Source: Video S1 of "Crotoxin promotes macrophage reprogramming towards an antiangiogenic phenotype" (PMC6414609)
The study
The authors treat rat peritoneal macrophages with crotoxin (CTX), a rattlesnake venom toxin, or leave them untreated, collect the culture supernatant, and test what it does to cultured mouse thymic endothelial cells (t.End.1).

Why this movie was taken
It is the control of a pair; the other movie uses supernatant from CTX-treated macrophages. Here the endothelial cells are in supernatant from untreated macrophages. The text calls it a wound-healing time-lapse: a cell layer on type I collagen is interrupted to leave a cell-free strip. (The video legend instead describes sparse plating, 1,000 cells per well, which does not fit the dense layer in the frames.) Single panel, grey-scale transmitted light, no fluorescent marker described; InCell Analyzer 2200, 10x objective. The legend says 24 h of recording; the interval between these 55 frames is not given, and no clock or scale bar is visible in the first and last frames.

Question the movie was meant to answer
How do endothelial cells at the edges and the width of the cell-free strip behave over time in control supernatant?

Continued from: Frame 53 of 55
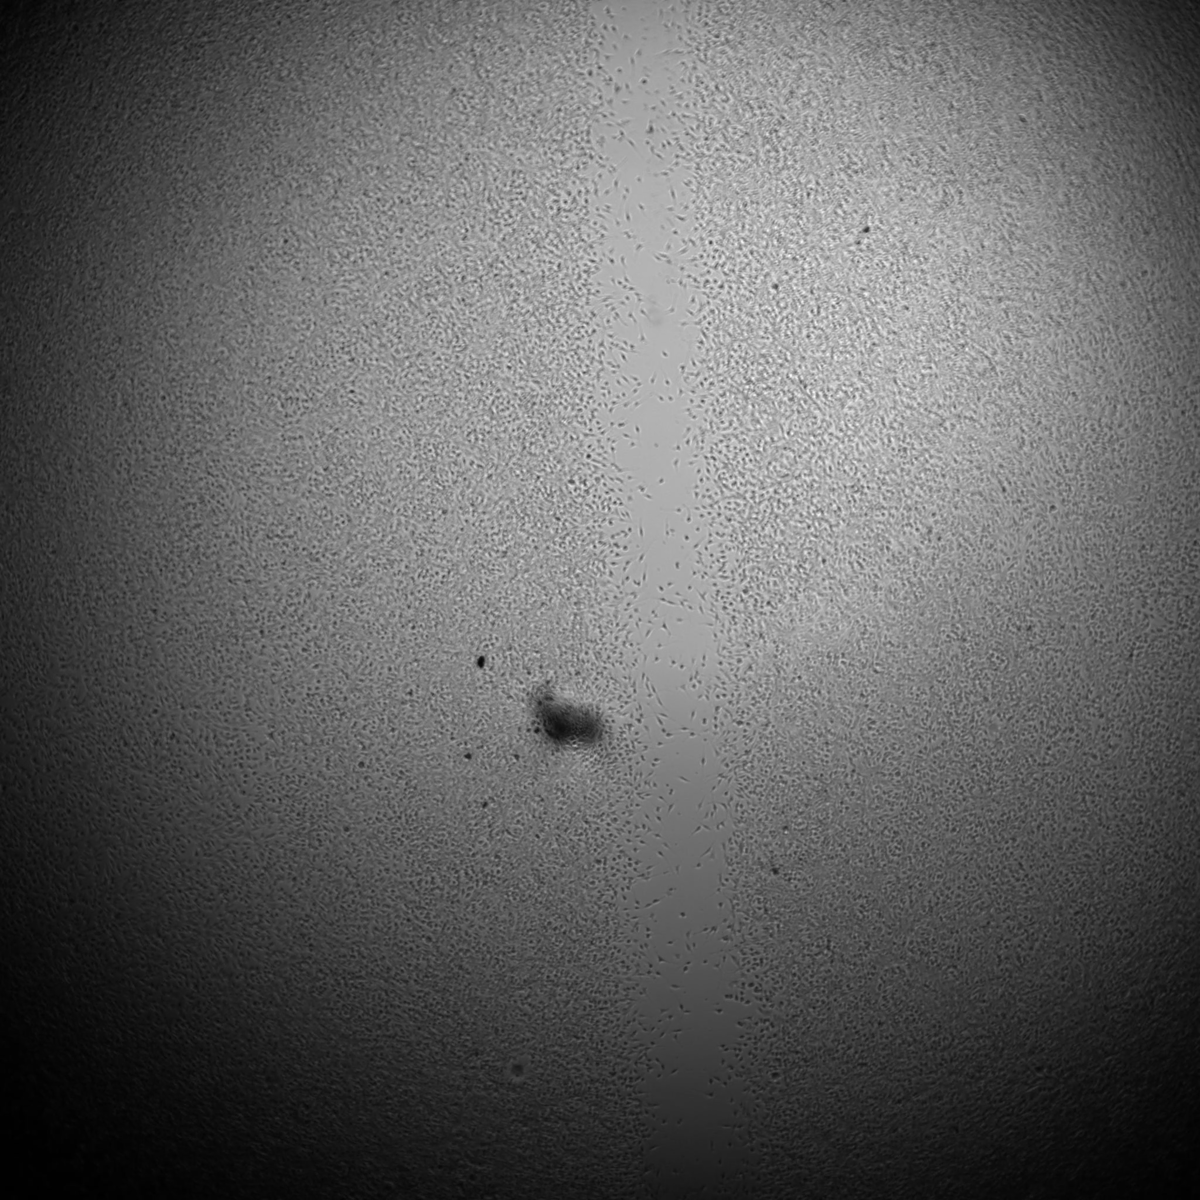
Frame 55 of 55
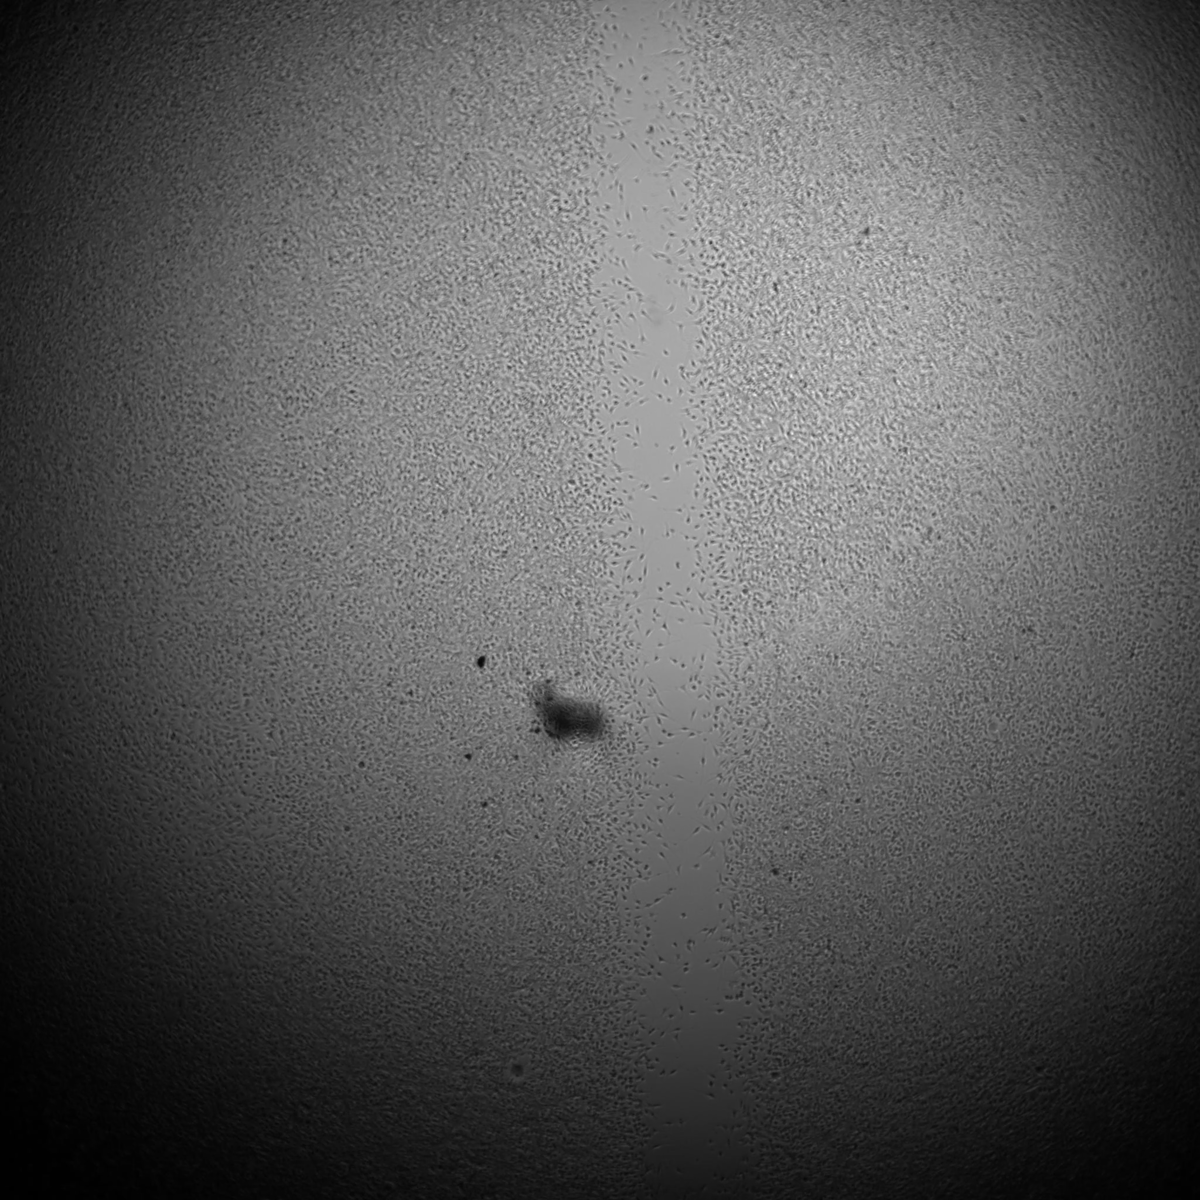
The endothelial cells end the recording still migrating as individuals, with the strip much narrower than at the start but open along its length. Over this last stretch (about 53 min if the 24 h are evenly divided), the strip loses only about 3% more. Spindles ahead of the close-up front change angle and spacing, while a multipolar cell and a cell holding a long process hardly travel. The cells are thus still motile at the end, so the incomplete closure is not a general arrest. More probably, adhesion turnover and weakly aligned headings turn little of their activity into advance.

Over the whole movie, early spreading gave way to slow, scattered, nearly steady invasion without a cohesive front. Several strip cells divided, so proliferation contributes to filling the gap, though its share is unknown. This sets the baseline for the crotoxin pair, but without plain medium for comparison it cannot show whether untreated macrophage products help or hinder migration. The large clump again creeps toward the strip independently of its small neighbours.

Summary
Endothelial cells facing free collagen normally close a gap by protruding, gripping the matrix through integrins and pulling their bodies forward; junctions may turn this into sheet movement. Times here assume 24 h evenly divided. During the first 1.5 h or so (frames 1–4), compact cells mainly spread, roughening the margins with little advance. By about 4.4 h (frame 11), edge cells had begun invading, and by 6.7 h (frame 16) pointed cells lay separately along both borders. From then to 24 h both fronts crept on at a nearly steady pace, easing by roughly a quarter after about 17 h (frame 39), without bursts or fingers, and the border broadened into scattered cells with bare collagen between them. Each dense edge gained about seven compact-cell widths in all. Most cells within the strip repeatedly changed shape and heading but travelled little, and none formed a bridge. Protrusion thus greatly exceeded net advance, probably through weak coupling, poorly aligned headings and inefficient traction or rear release. At least four cells in the strip or at its margin also rounded up and split into two (around frames 28–30 and 44), so closure was not migration alone.

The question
In control supernatant, both edges move inward slowly and about equally, and become ragged as cells scatter from them. The strip narrows but stays open along its length at about 24 h. Between frames 1 and 55 its width falls by about half if the dense edges are followed, and by about 60% if scattered cells are counted as filling it. Only about a third of this loss had occurred by frame 16 and half by about frame 27. Frames 1, 16, 32 and 55 show this best. The movie answers the descriptive question clearly, but the absolute rate only partly, since scale and interval are missing. It cannot show the supernatant's effect by itself. By one common edge measure the strip in the crotoxin-pair movie loses about 46% of its width against about 62% here, one strip each, so the direction is suggestive only.

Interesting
1. Edge cells invade singly, without a cohesive front. Their junctions may be immature, macrophage products may loosen them, or the line itself may couple weakly: it comes from a thymic hemangioma and carries polyoma middle T antigen (PMC8371242). Scattering is clear; its cause is a guess. VE-cadherin staining, older monolayers and a plain-medium control would test this.

2. Rounding means different things in different cells. Some rounded cells divide within about two hours of rounding, while one stays compact for about seven hours and then respreads. One margin cell also held a long process for more than an hour (frames 36–39) before its body moved along it (by frame 44), so traction or rear release may limit migration as much as protrusion does. I am confident of the divisions and fairly confident of the delayed following. Faster imaging with paxillin and actin reporters could separate adhesion from traction; a nuclear marker or a mitotic inhibitor would give the share of closure due to division.

3. A large clump travels toward the strip while smaller dark clumps stay or shift away (frames 1, 16 and 55). Cells may be hauling it, or it may drift. The movement is clear, the mechanism very uncertain. Confocal imaging, tracked inert beads and a myosin inhibitor would help; vital dyes would show whether it contains living cells.

